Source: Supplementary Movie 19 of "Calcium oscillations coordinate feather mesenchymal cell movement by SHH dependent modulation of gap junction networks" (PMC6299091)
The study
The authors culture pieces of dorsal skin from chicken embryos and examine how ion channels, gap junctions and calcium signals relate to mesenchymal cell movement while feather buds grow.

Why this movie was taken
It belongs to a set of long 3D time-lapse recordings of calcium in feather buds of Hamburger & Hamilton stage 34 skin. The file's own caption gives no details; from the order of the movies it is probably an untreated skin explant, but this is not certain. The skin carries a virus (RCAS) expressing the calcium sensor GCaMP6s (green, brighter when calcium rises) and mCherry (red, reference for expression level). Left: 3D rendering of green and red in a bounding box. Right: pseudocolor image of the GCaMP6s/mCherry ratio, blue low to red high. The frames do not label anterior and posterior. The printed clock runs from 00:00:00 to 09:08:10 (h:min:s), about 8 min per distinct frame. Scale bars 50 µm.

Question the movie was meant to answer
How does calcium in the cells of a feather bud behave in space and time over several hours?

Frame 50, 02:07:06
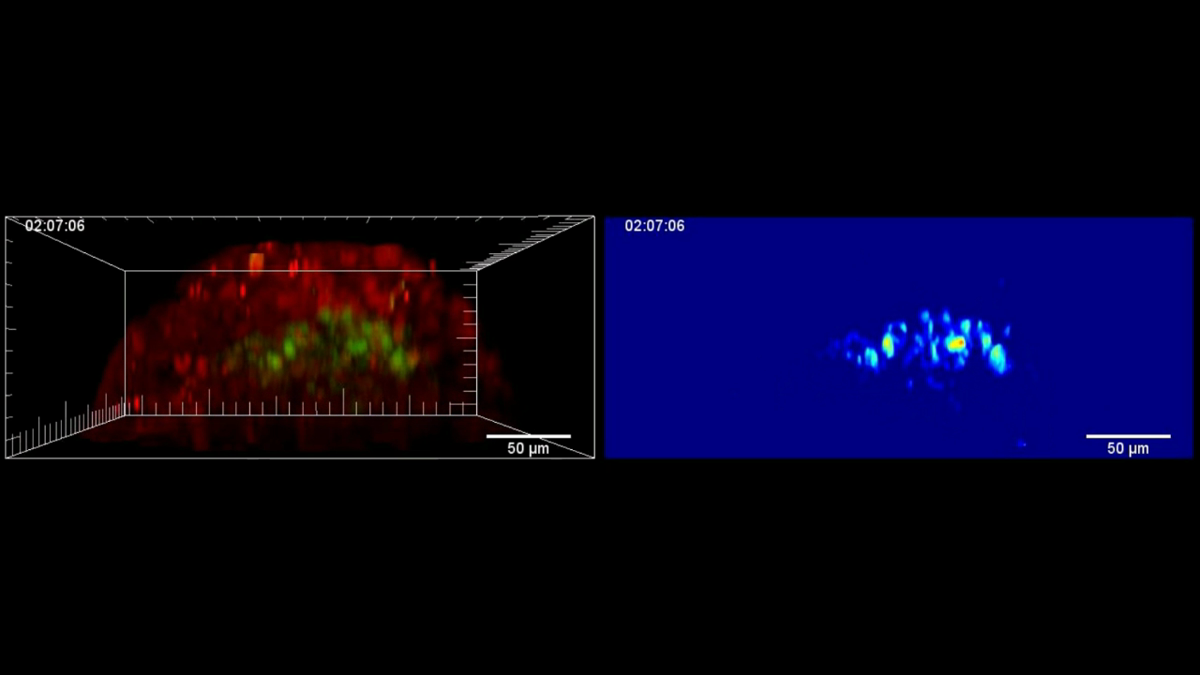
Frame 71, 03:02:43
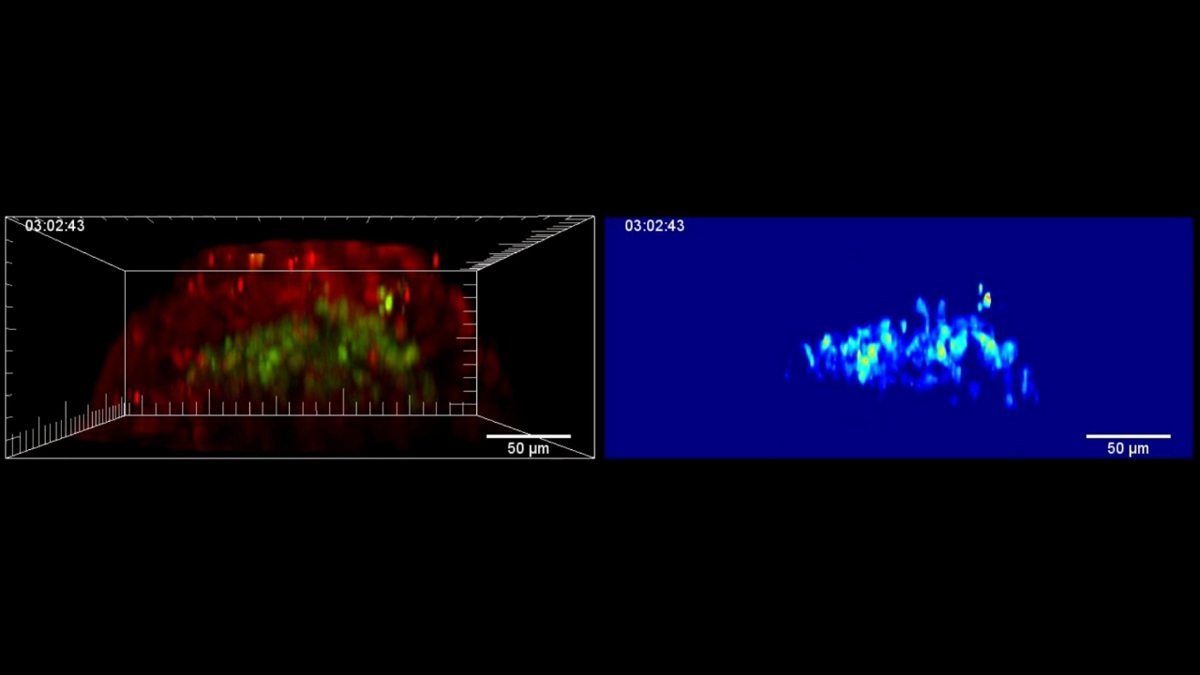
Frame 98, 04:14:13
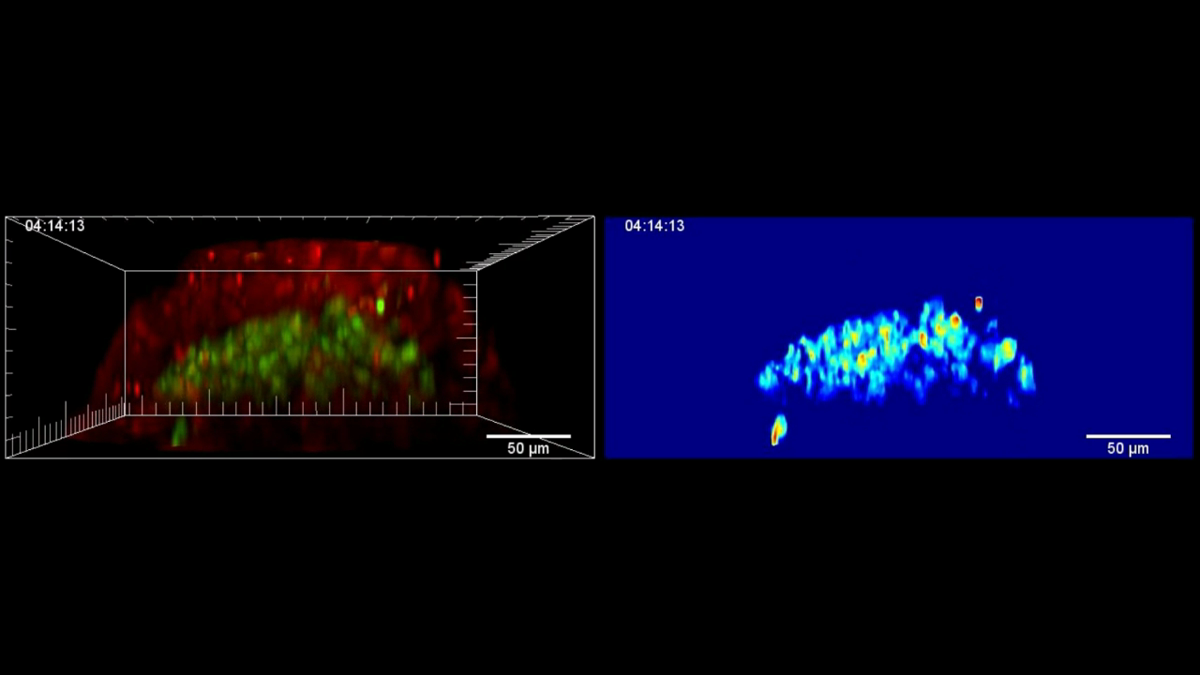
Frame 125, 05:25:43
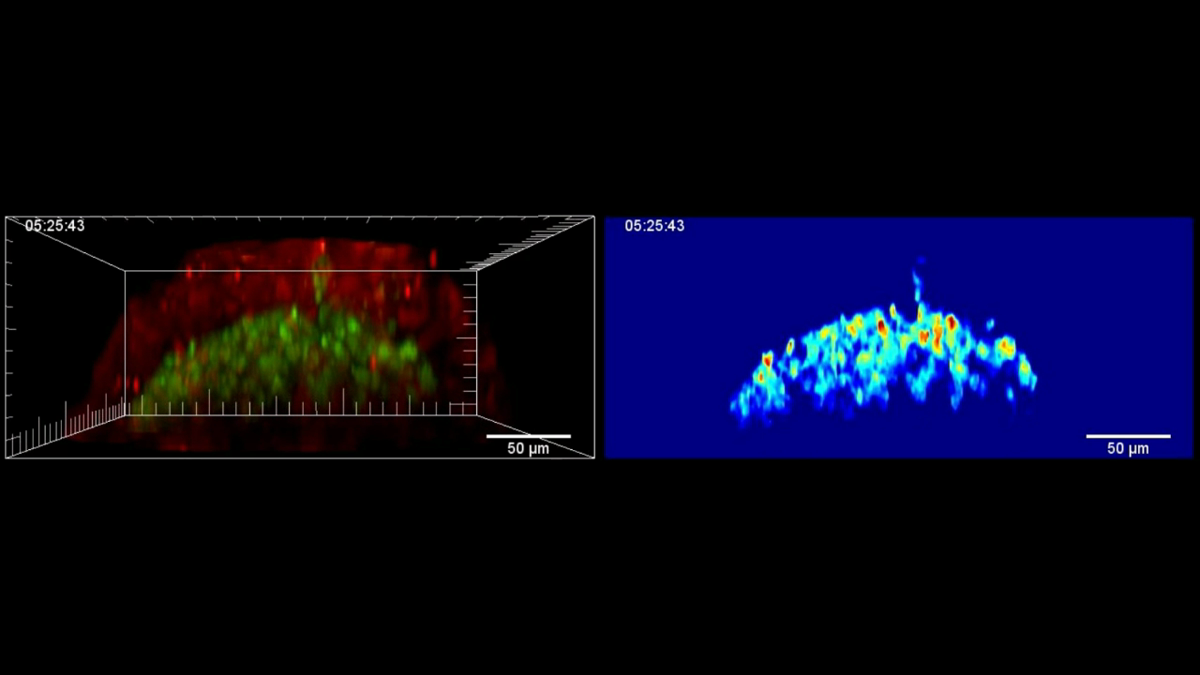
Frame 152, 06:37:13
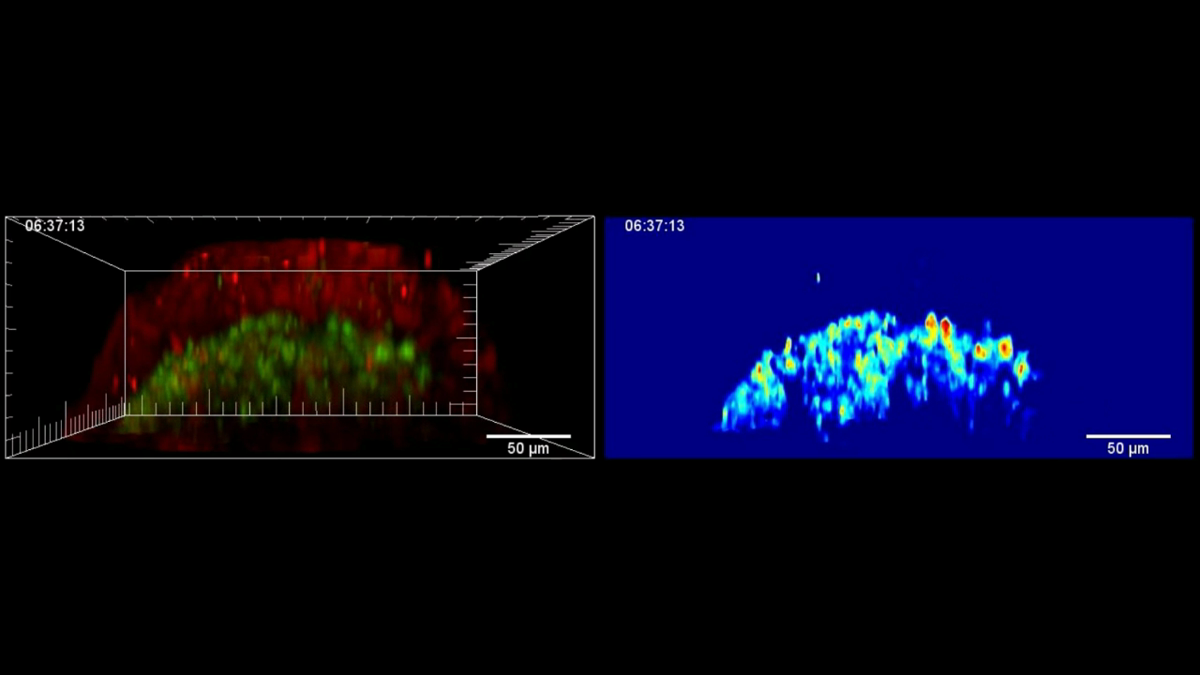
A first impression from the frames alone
Active territory expands on one flank only, while the opposite border stays nearly fixed. Seen: during the second rise the edge on one flank moves outward and toward the base by about 40-50 µm between about 03:00 and 05:26, and a little farther later. The main border on the opposite flank stays near where it was during the first rise for most of the recording. The first rise was strongest at the fixed side and centre; the second is centred toward the expanding side. Inference: an unmarked polarity, perhaps anterior-posterior, may control which cells can be recruited. The advance, around 0.3-0.4 µm per minute, is much slower than typical intercellular calcium waves, so it could reflect slowly changing competence or a diffusing or transcriptional signal. The notes report the advance but not its contrast with the fixed border.

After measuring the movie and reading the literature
Calcium-active core spreads toward one flank, already reported
In one growing chick feather bud, the area of calcium-active cells starts near the rear tip and spreads slowly toward the front base, as the authors reported, while its rear edge stays put, perhaps because it already lies against the outer cell layer.

The test that matters most cannot be run here: there is no second oriented control bud in the files opened, and no tissue marker in this one. All counts below are from one bud seen in three movies.

In it, the long second calcium rise has one travelling border and one still border. In the 3D view the left edge moves from 127 to 86 µm between 3.2 and 5.3 h and reaches 76 µm by 7.2 h, while the right edge stays within 250 ± 8 µm in 29 of 29 distinct frames at a low threshold and 27 of 29 at a higher one. The XY and XZ sections agree (27 of 27 and 26 of 27 frames). After the first peak the left gains 5055 active pixels in XY and the right 127. Drift over the advance is about 3 µm. Expansion is not purely one-sided: in XY the top edge also moves out by about 14 µm.

The direction is already in the source. Fig. 5a makes left anterior and right posterior; the caption, text and Fig. 9 describe a posterior-distal start and anterior-proximal expansion. The authors also argue that the slow pace tracks gap-junction network building. The first reader's polarity and slow-competence ideas are theirs. My speed of 0.3-0.7 µm/min is below their 1.7; that figure could not be displayed.

The still posterior edge is not stated in what I read. I first put it down to missing sensor. A row count weakens that: mCherry-positive pixels lie just outside the right edge in 48 of 135 XY rows and 56 of 79 XZ rows at the first peak, against 82 and 73 on the left. The sensor is thinner there, not absent. The likelier reason is anatomy. Figs 6a and 1b show a mesenchymal core within a thick epithelial rim, and at 6 h the active core ends 42-44 µm inside the outer mCherry limit on both sides, with a silent sensor-positive rim on the left too. So the core probably began near the posterior limit of the mesenchyme and filled toward the anterior. This is inference, at about 0.6.

Against the anterior spread itself, only 0.35 (XY) and 0.56 (XZ) of later-recruited left pixels cleared the sensor floor at 1.3 h, so cells or signal coming into view may contribute. The strip movie is too short, and the blocked buds form no zone. Cause and mechanism remain untested here. Oriented replicates with the epithelium marked would decide.

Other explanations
(a) Posterior barrier within sensor-positive mesenchyme. For: right edge held in 29 of 29 frames; sensor-positive silent cells lie outside it in 48 of 135 XY rows and 56 of 79 XZ rows. Against: those cells may be epithelium, since a sensor-positive rim outside the core is also silent on the left at 6 h (112 of 163 XY rows). About 0.2. (b) Too little sensor at the right. For: mCherry falls outside the right edge (XY 31.4 to 10.0/7.9/6.9; XZ 37.8 to 21.0/11.3/11.9), near zero beyond x = 210 µm in the XY mid-band. Against: the row counts above. About 0.2 alone. (c) Drift or growth. For: silhouette moves about 17 µm. Against: drift about 3 µm. About 0.05 as main cause of the left advance. (d) Focus or depth as the bud rises. For: dark core in XZ and hollow ring late in XY; low prior sensor signal in 44-65% of later-recruited left pixels. Against: ordered onset, r = -0.97. About 0.15 as main cause. (e) Diffusion of calcium or a fast wave: 0.3-0.7 µm/min is far below several µm per second cited by the authors. About 0.03.

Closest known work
PMC6299091 (source; opened as passages): same bud, direction and slow-network reading; differs in giving no posterior-edge measurement and a faster speed (1.7 against 0.3-0.7 µm/min here; its definition was not checked). What is left as new is only the measured stillness of the posterior edge in 1 bud. PMC11161087 (opened, passages): connexins in feather patterning, cites the source for calcium; no edge measurement in the passages read. PMC6383868 (abstract only): feather-row wave across skin, another scale and signal.

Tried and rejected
Sensor absence as the main reason for the fixed right edge, my first account, was lowered after the row counts. Two scripts failed (unsupported argument; onset index, a check, after giving drift values) and were repaired. XY right-edge slopes at 3.0-5.5 h (+0.18 to +0.67 µm/min) reflect the largest-component rule switching fragments near 3.2 h and are not used. Edges after 8 h are unreliable for the same reason. Treated movies: sampled active pixels peaked at 12427 in Movie 19, 166 in nifedipine and 291 in carbenoxolone (18 frames each), so there is no edge to compare.

